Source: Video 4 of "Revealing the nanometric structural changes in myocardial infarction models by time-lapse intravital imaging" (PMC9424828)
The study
The authors develop two-photon imaging of the beating heart in living mice, with the left ventricle exposed through an opening between the ribs, to follow structures inside heart muscle cells in healthy and infarcted hearts.

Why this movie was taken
It belongs to a set testing a tissue stabilizer (a ring with a coverslip resting on the heart) combined with triggering of the scanner by the R peak of the ECG. Each movie of the set uses one fixed delay after the R peak (0, 5, 10 or 20 ms). File order points to 0 ms, but no label in the frames confirms it. Red is di-2-anepeq, a membrane dye injected into the tail vein; it stains the outer membranes and transverse tubules of cardiomyocytes. Single panel. The caption does not state whether the heart is healthy. The printed clock runs from 0 to 24.07 s over 140 frames, about 0.17 s apart on average. Scale bar 20 µm.

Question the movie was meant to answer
How do the sharpness and position of the tissue compare from frame to frame when acquisition is tied to the ECG?

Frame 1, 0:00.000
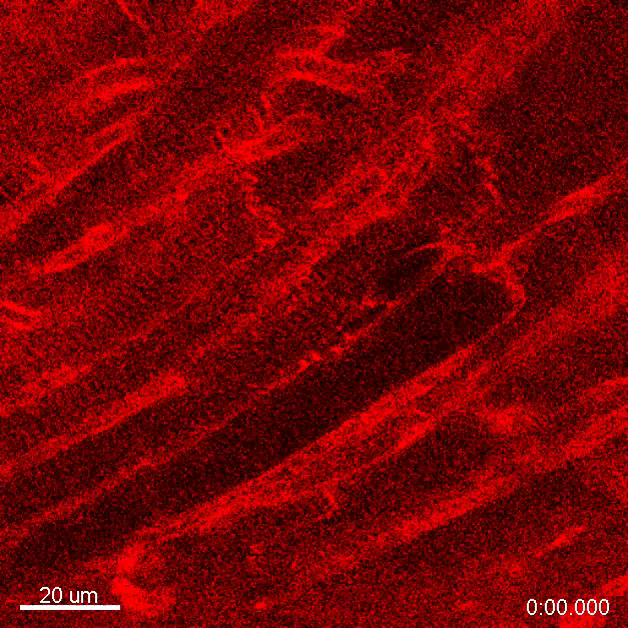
The left ventricular wall is built from long, roughly parallel cardiomyocytes, joined end to end so that excitation and force pass along the muscle. Di-2-anepeq marks their outer membranes and transverse tubules, the inward folds that carry each action potential deep into the cell, where calcium release then triggers shortening. Here stained borders outline neighbouring myocytes around largely dark interiors. One weakly stained profile, about 13 µm wide and ending bluntly against its neighbours, is probably a myocyte, and jagged membranes crossing the fibre axis may be intercalated discs, which look folded in lengthwise view (PMC7153594). T-tubule stripes about 2 µm apart along the fibres cannot be told from noise in this frame. The thicker stained bands between cells probably combine adjoining membranes with capillaries.

With each beat, the R peak marks ventricular depolarization, and contraction follows after a short lag. If the delay is 0 ms, scanning starts near the end of filling, before much shortening; the image alone cannot establish that phase. Thin, continuous borders show that the tissue moved little while most of this frame was scanned. The experiment now asks whether the stabilized muscle returns to the same position and depth at each trigger. This frame is the reference, and it cannot tell us whether the heart is healthy.

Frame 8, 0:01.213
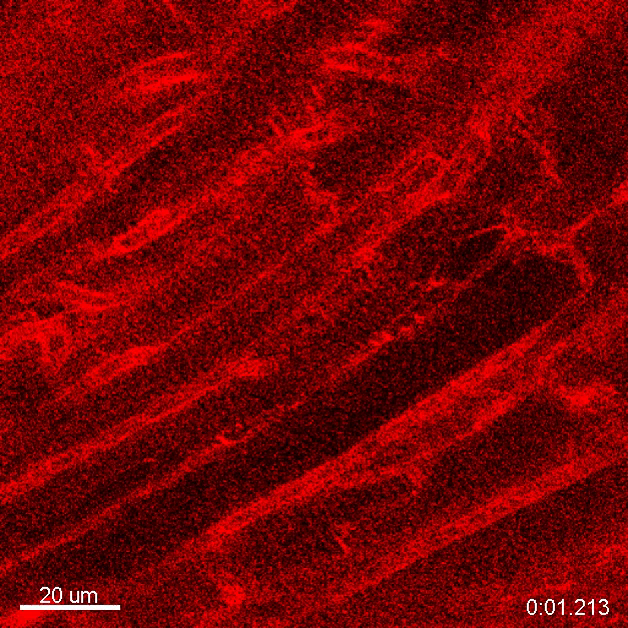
The muscle does not return to the same place on every trigger, although its cells keep their arrangement. The blunt-ended myocyte, its neighbours and the jagged membranes between them move together, mostly along the fibre axis. The blunt end reaches about 20 µm from its reference position at 0.18 s and again at 0.70 s, is back within about 5 µm at 0.35, 0.87 and 1.04 s, and now lies about 14 µm away. This is a repeated excursion, not steady drift.

Its spacing of roughly 0.5 s suggests breathing or ventilation, slower than a mouse heartbeat, pushing the heart; an ECG trigger would not correct that. Irregular triggering remains possible.

Di-2-anepeq borders stay crisp, so the tissue is fairly still while each frame is scanned. The myocyte keeps about the same width, giving no clear sign of shortening. Shifts grow from about 10 µm to 16 µm down the scan, which could be tissue strain or motion during scanning. Changing membrane profiles also suggest small shifts in depth.

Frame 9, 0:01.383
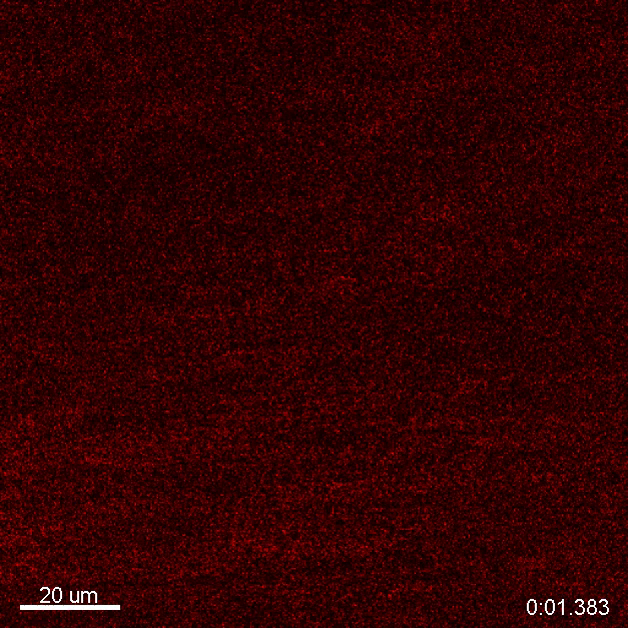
The muscle has probably been carried out of the focal plane, taking the myocytes out of view within 0.17 s. Di-2-anepeq signal falls across the whole field; neither the blunt-ended myocyte nor any membrane border can be followed, even after brightening. Dye cannot leave the membranes that fast, and the few-percent voltage response known for this dye family is far too small. Sideways motion alone would smear the borders but largely keep their total signal, so a shift in depth fits better. Faint streaks along the scan lines, stronger in the later-scanned half, suggest that the tissue was also moving during acquisition and perhaps coming back toward focus.

Earlier excursions were followed by a return near the reference; this one was not. A larger breath or a mistimed trigger that caught contraction could explain it, as could a brief loss of illumination or detection. Whether the cells shortened cannot be judged here.

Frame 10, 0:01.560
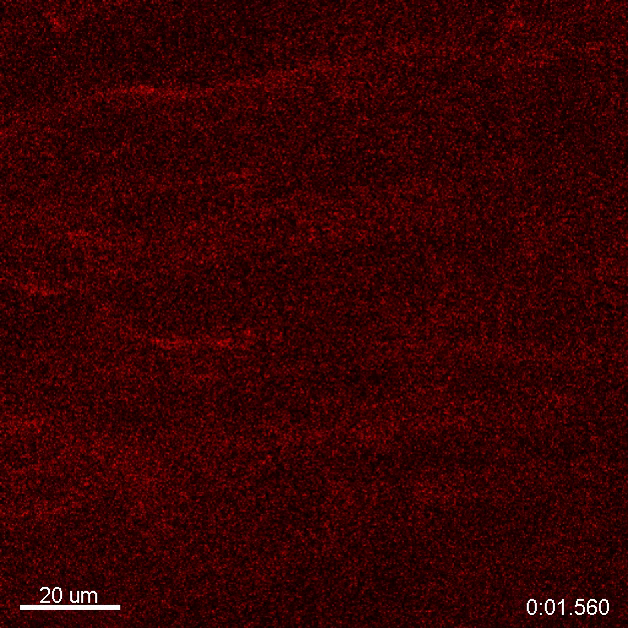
The muscle is probably on its way back toward the focal plane but has not reached its reference depth. Di-2-anepeq again marks a few membrane stretches, but they lie much flatter than the fibres seen earlier; the longest is gently curved and at least 50 µm long. They could be the sides of myocytes or capillaries distorted because the tissue moved during the scan, or fibres at another depth. The cells between them stay too faint to outline, and the blunt-ended myocyte cannot be identified.

This patchy recovery fits a tilted or uneven tissue surface crossing the focal plane better than a brief loss of light, which should have brought the whole picture back.

Two poor frames in a row make a single mistimed trigger less likely, and both arrived at ordinary intervals of about 0.17 s, so no trigger was plainly missed. They also fall where the earlier 0.5 s rhythm predicted near-reference positions, so regular breathing alone does not explain them; a deeper breath, slipping contact with the stabilizer or several mistimed triggers could. Shortening still cannot be judged.

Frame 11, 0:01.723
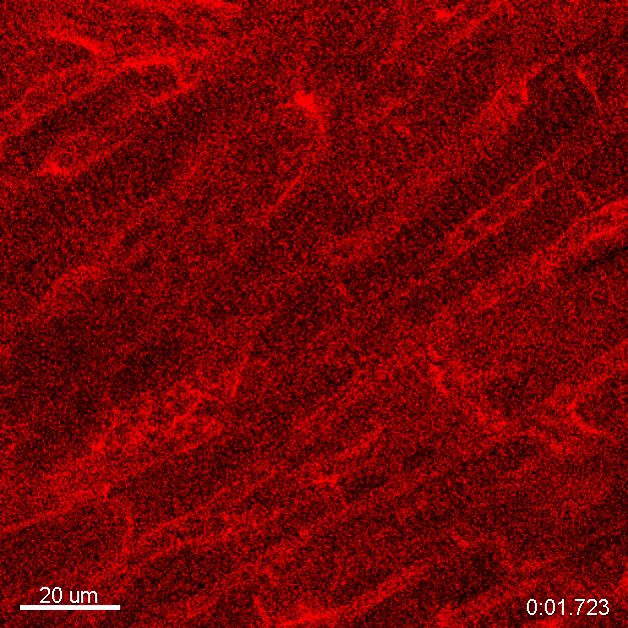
The heart muscle has come back into the focal plane, and its myocytes are visible again across the whole field. Di-2-anepeq outlines long, oblique, roughly parallel cells, with jagged membranes crossing between some of them, possibly intercalated discs. Two parallel borders about 4 µm apart may mark a capillary. This recovery within 0.16 s shows that the dye stayed in the membranes and that the excursion was reversible, lasting about 0.5 s at most between sharp frames. That suits a deep breath or brief mistriggering better than lasting slippage of the stabilizer.

I cannot securely identify the blunt-ended myocyte, so the tissue has regained focus but not demonstrably its reference position or depth. ECG timing alone has not held the muscle still from trigger to trigger.

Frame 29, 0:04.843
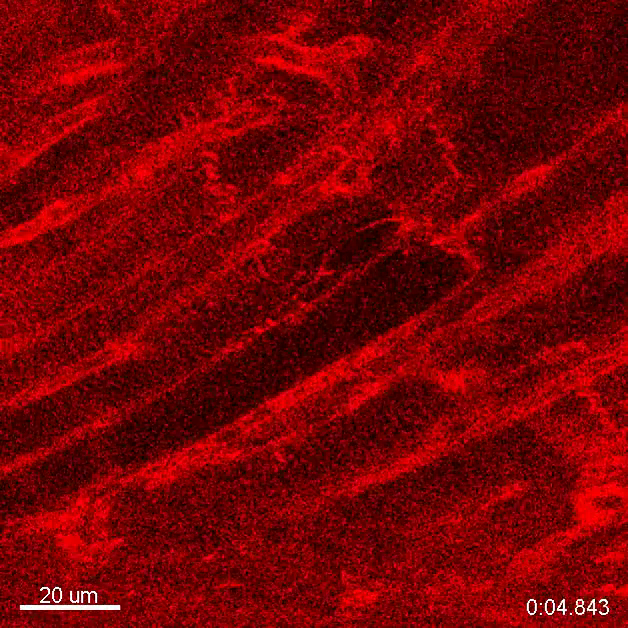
The stabilized muscle glides back to its old place after the loss, but a breathing-like rhythm keeps moving it. The dark, blunt-ended myocyte, still about 13 µm wide, is probably recognizable by 2.25 s. It and its neighbours then drift back obliquely to the fibres, about 20 µm by 3.29 s, to within about 5 µm of the first frame. The heart is probably recoiling against the coverslip.

The cells do not then rest. Excursions of about 20 µm recur roughly every 0.5 s, for example at 3.63, 4.16 and 4.68 s. At 3.97 s, near the opposite end of this swing, the last-scanned tissue keeps its signal but loses its borders, so the muscle was probably moving fast late in that scan.

Near 1.91 s, di-2-anepeq shows cross-stripes about 2.1 µm apart, close to the T-tubule spacing of 2.10 to 2.25 µm reported in living mouse hearts (PMC6126089). Later, zigzag junctions, probably intercalated discs, and spots along the dark myocyte's edge stand out instead, so depth probably changed. Its steady width gives no sign of shortening.

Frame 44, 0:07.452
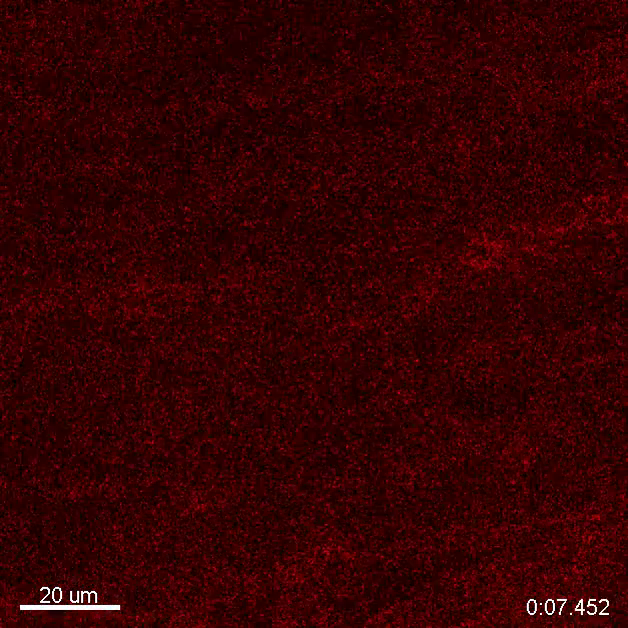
The stabilized muscle keeps swinging in a breathing-like rhythm and then leaves the focal plane a second time. At 5.21 s the dark myocyte's end lies nearly 30 µm from its 4.84 s position; it is most of the way back by 5.38 and 5.54 s, then swings out again at 5.73 s. Neighbouring cells move with it. At both extremes the fibres look steeper and the myocyte bent; motion during scanning could distort them this way as well as real strain, so this is not evidence of contraction. At 6.05 s, near the opposite extreme, the last-scanned tissue keeps its signal but loses its borders, as at 3.97 s.

The cells are still sharp at 7.11 s. By 7.27 s only flat, near-parallel streaks remain over the whole scan, suggesting fast motion, and by 7.45 s almost all di-2-anepeq borders have vanished. As in the first loss, depth displacement fits better than dye loss. Recurrence about 6 s later weakens a one-off slip and suits an occasional deep breath or mistriggering, neither shown directly. Reversal of this loss remains to be seen.

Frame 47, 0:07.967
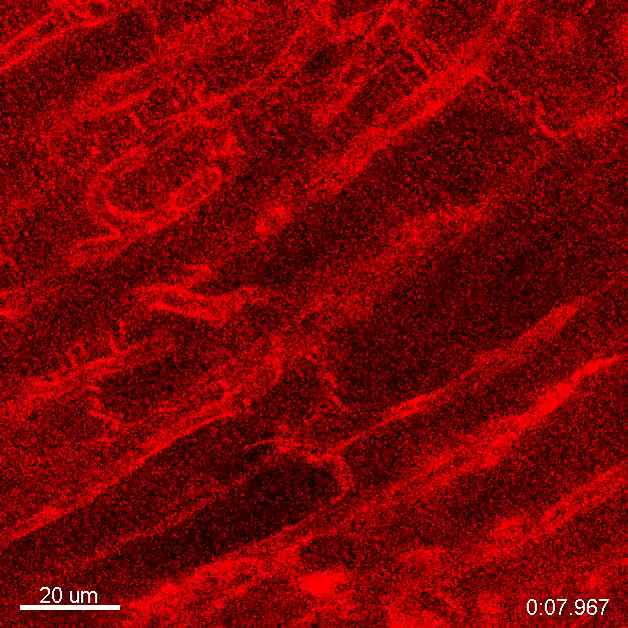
The heart muscle returns to focus, so the second loss was reversible too. Di-2-anepeq borders are blurred and patchy by 7.62 s and sharp by 7.79 s. From the last sharp frame to the first, this loss spans about 0.68 s, slightly longer than the first at 0.51 s. Frames kept arriving at ordinary intervals of about 0.17 s, so no trigger was plainly missed. A recurring mechanical push, perhaps an occasional deep breath, is plausible, but two events do not prove a rhythm.

Focus returns before position settles. Between the last two triggers, the folded junction, the jagged cell end and the dark myocyte's probable blunt end move together by about 30 µm, obliquely to the fibres.

At 7.79 s several myocytes show cross-stripes about 2.1 µm apart, strengthening the T-tubule reading. These are less evident now, while short membrane spurs remain along some borders; a small depth change is likelier than membrane remodelling in 0.17 s. The dark myocyte's width, about 12 µm, still gives no clear sign of shortening.

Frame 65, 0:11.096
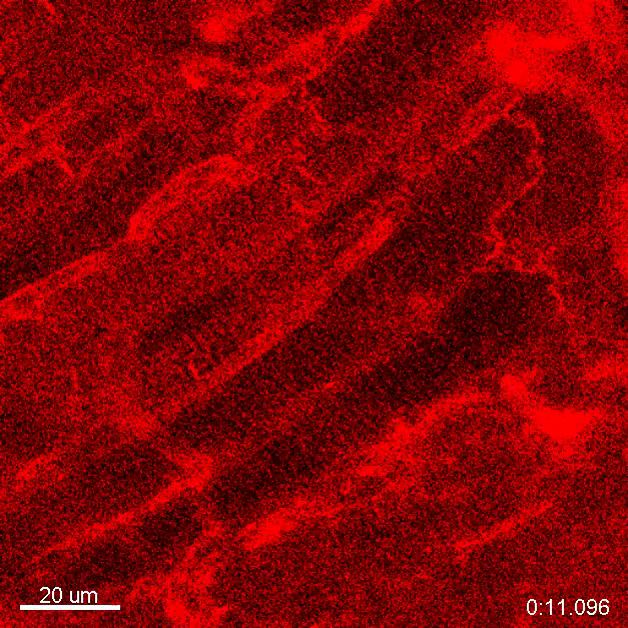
The stabilized muscle glides back to about its old place, as after the first loss, while a breathing-like swing continues. The dark myocyte's blunt end and its neighbours move together by roughly 40 µm between 7.97 and 9.01 s, mostly along the fibre axis. By 11.10 s they lie within about 10 µm of where they were in the first frame. That return fits elastic recoil better than slippage under the coverslip. Excursions of about 15 to 20 µm still recur, so the wall has not stopped.

At 9.52, 9.87 and 10.39 s, near the same extreme of this swing, di-2-anepeq borders stay sharp in the first-scanned tissue but vanish in the last-scanned part, which keeps its signal. Fast motion late in the scan fits this better than complete loss of focus.

The optical section has changed even though sideways position recovered. A stepped membrane now links the ends of the dark myocyte and its neighbour, strengthening the intercalated-disc reading, and intense bands beside them may be small vessels. The junction's shape survives the displacement and the dark cell remains about 13 µm wide, so bulk transport fits better than contraction.

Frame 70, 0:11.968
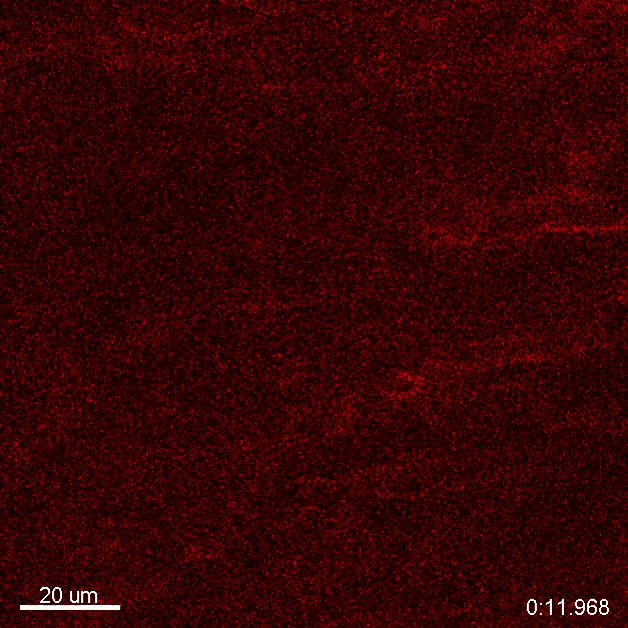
The heart muscle leaves its resting position in stages and drops out of focus again, so the pause at 11.10 s lasted only until about 11.27 s. By 11.43 s the dark myocyte and its stepped junction have shifted about 15 µm, to the extreme of the swing where borders were lost before, and di-2-anepeq shows bands about 10 µm wide beside them, probably small vessels brought in by a shift in depth. There and at 11.60 s, the last-scanned tissue becomes a streaky haze that keeps its signal but loses its borders. That suggests fast motion late in the scan, possibly contraction starting, though shortening is not shown.

By 11.79 s borders are sharp again, but the fibres lie flatter and what is probably the same junction sits some 65 µm away, mostly along the fibres. Tissue moving against the scan would flatten and crowd the cells this way.

By 11.97 s only faint strands remain, so depth displacement again fits best. This third complete loss begins about 4.5 s after the second, against about 6 s for the first gap, so any recurring push, perhaps a deep breath, is not strictly regular. Poor stabilizer contact or mistriggering remain possible.

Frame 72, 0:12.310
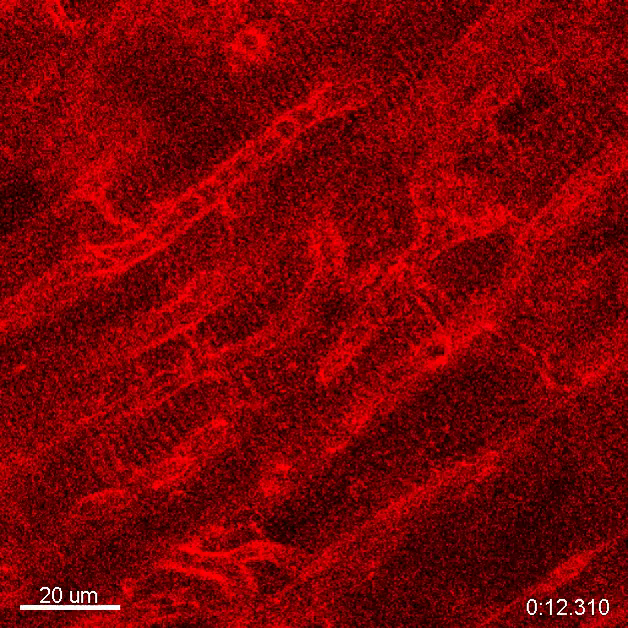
The heart muscle swings back into focus between two triggers, so this third complete loss was reversible too. At 12.12 s di-2-anepeq still shows only faint oblique bands; by 12.31 s cell borders are sharp across the field. Measured between sharp frames, the three losses lasted about 0.51, 0.68 and 0.52 s, and they began about 6 and then 4.5 s apart. Similar durations at unequal gaps suggest a repeated but irregular push, perhaps occasional deep breaths, though grouped mistriggers remain possible.

The dark myocyte cannot be securely identified, so focus has recovered without proof that position or depth has. Several cells show cross-stripes about 2.1 µm apart, close to the T-tubule spacing of 2.10 to 2.25 µm reported in living mouse hearts (PMC6126089). That spacing matches the earlier stripes and gives no sign of strong shortening, but small length changes would be missed.

Paired membranes about 5 µm apart enclose rounded profiles. This is probably a capillary holding blood cells, which an intravenous membrane dye could stain; flow is not shown.

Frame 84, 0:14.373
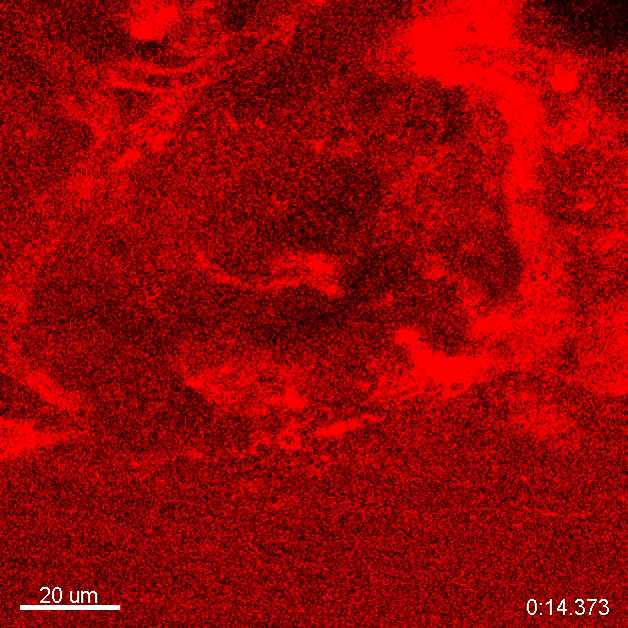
The heart muscle glides back after the third loss, as after the earlier ones, and is then disturbed twice within single scans. By 12.48 s the dark myocyte and its stepped end junction are back, but displaced by about 50 µm from the first frame. They return mostly along the fibres, about 25 µm within the next trigger, and by 13.17 to 13.69 s lie within roughly 15 µm of the original place. The junction keeps its shape and the myocyte stays about 13 µm wide, so bulk transport again explains this better than shortening. The repeated path suggests elastic recoil after each large push.

Breathing-like swings then resume. At 13.85 s, and again 0.52 s later at 14.37 s, the last-scanned third keeps its signal but loses all borders, as at 11.43 and 11.60 s. That spacing, about three triggers, matches the swing. Fast motion late in the scan is likely; early contraction could add to it, but the image cannot separate them.

Beside the junction, di-2-anepeq marks a small vessel, which by 14.37 s forms a wide, continuous band while fine myocyte borders fade, suggesting a shift in depth. Small rings about 4 µm across may be capillaries in cross-section or blood cells.

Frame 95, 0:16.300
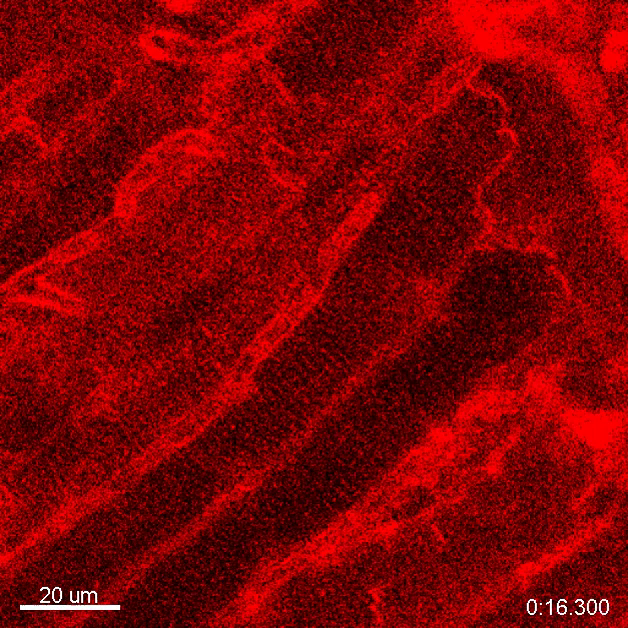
The heart muscle recovers from the partial disturbance but keeps swinging, and the border loss repeats in step with that swing. By 14.73 s the dark myocyte, its stepped junction and the neighbouring vessel are back. Their positions nearly match at 14.73 and 15.25 s, and again at 15.08 and 15.60 s, but lie 15 to 20 µm away in between. This is the 0.5 s rhythm, probably ventilation.

At 15.41 s and again at 15.93 s the tissue reaches the same extreme and the last third of the scan loses its borders while keeping its signal, as at 13.85 and 14.37 s. These events are one or two 0.52 s cycles apart, not at every trigger, which ties them to the breathing-like rhythm. Yet they start at nearly the same scan stage, so contraction beginning a fixed time after the R peak may also contribute; shortening remains unproven. Di-2-anepeq again fills the vessel, now a sharp band 8 to 10 µm wide, supporting a shift in depth.

By 16.30 s the same junction is sharp and close to its 15.60 s position, so the excursion is reversible without slippage.

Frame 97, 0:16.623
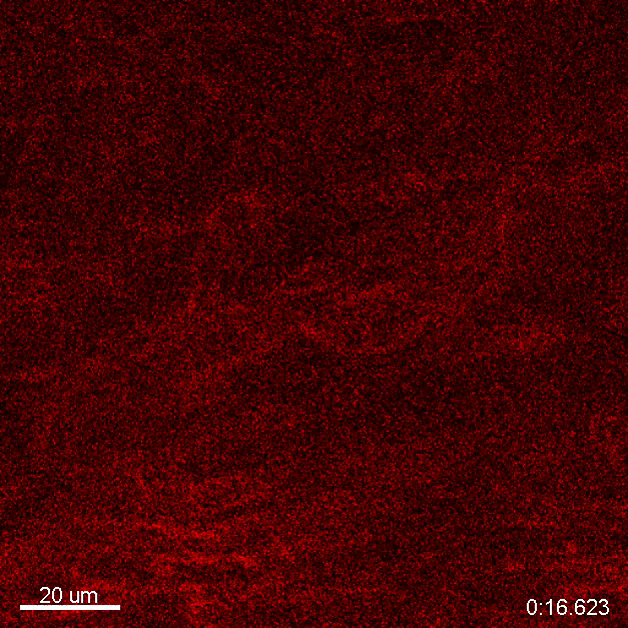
The heart muscle leaves the focal plane for a fourth time, abruptly: the stepped junction was sharp at 16.30 s, yet 0.15 s later no myocyte can be recognized. At 16.45 s di-2-anepeq survives only as faint, near-parallel streaks lying much flatter than the fibres, and they span the whole scan. Tissue moving fast during scanning would stretch membranes this way, though the overall loss of signal still requires a shift in depth. By 16.62 s the streaks give way to faint, curved or oblique bands, slightly stronger in the last-scanned part, so the motion has probably slowed while the cells remain out of focus.

This loss begins about 4.5 s after the third, which itself began about 4.5 s after the second; the first gap was about 6 s. That modestly revives a recurring push such as an occasional deep breath, but grouped mistriggers during contraction remain possible. Neither shortening nor recovery can be judged here.

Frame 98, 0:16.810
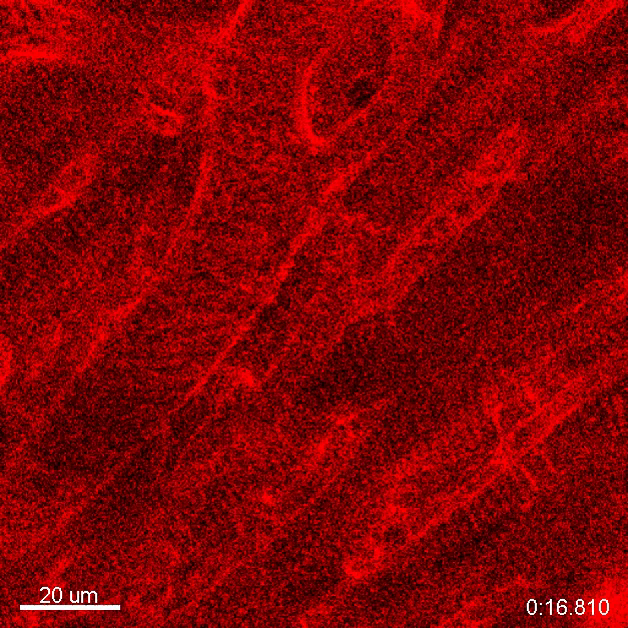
The heart muscle comes back into the focal plane, so the fourth complete loss was reversible as well. Di-2-anepeq outlines myocytes across the whole field within 0.19 s of the last faint bands, far too quickly for dye to re-enter the membranes. From the last sharp frame to the first it spans about 0.5 s, within the 0.5 to 0.7 s of the earlier losses. Such similar durations suit a repeated mechanical push, perhaps a deep breath, but grouped mistriggers could still mimic it.

The dark myocyte and its stepped junction are not securely identifiable. One rounded cell end is outlined, but it cannot be matched to the dark myocyte, so focus has returned without proof of the same position or depth. Paired membranes about 4 µm apart, probably a capillary, run along the fibres. Some cells again show cross-stripes about 2.2 µm apart, as T-tubules would; this matches the earlier frames and gives no sign of strong shortening. Short spurs also enter a myocyte nearly at right angles to its border. Their wider spacing, roughly 4 µm, may mean only some tubules are in focus and does not show that the cell lengthened.

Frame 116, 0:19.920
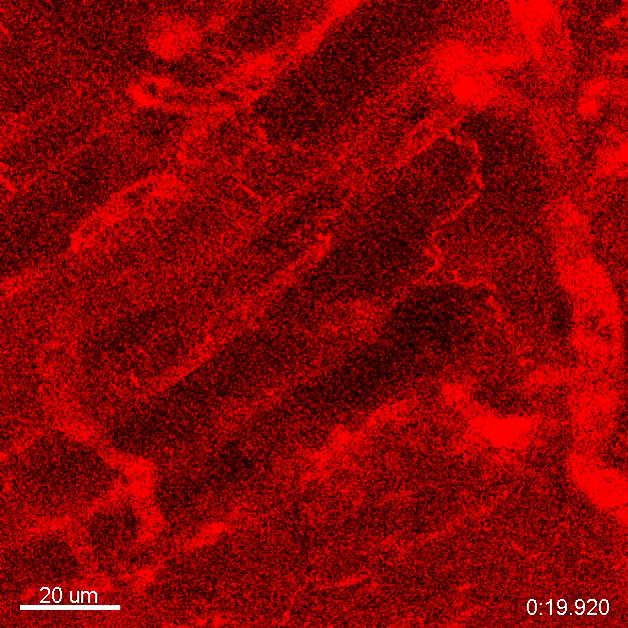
The heart muscle glides back after the fourth loss, then keeps swinging around its earlier position, probably at another depth. By 17.15 s, 0.34 s after focus returned, the dark myocyte and its stepped end junction are back, so recognizable position follows focus, as after earlier losses. The junction and its neighbours then travel together obliquely to the fibres, about 15 µm between 17.33 and 17.85 s and some 8 µm more by 18.36 s. This return path resembles the one after the third loss and again suggests recoil of the wall against the coverslip.

The drift ends near 18.2 s, but the cells still swing by 15 to 20 µm, with outward positions at 18.71, 19.23 and 19.74 s. These are about 0.5 s apart, so the probable ventilation rhythm persists.

During the drift, the dark myocyte's sides blur, while di-2-anepeq increasingly marks a vessel about 10 µm wide crossing the fibre direction and a second, curved one beyond the myocytes' other ends. Their arrival fits a shift in depth better than new staining. The wider vessel exceeds a typical capillary and may be a venule, but flow is not shown. The junction keeps its steps throughout, with no clear sign of shortening.

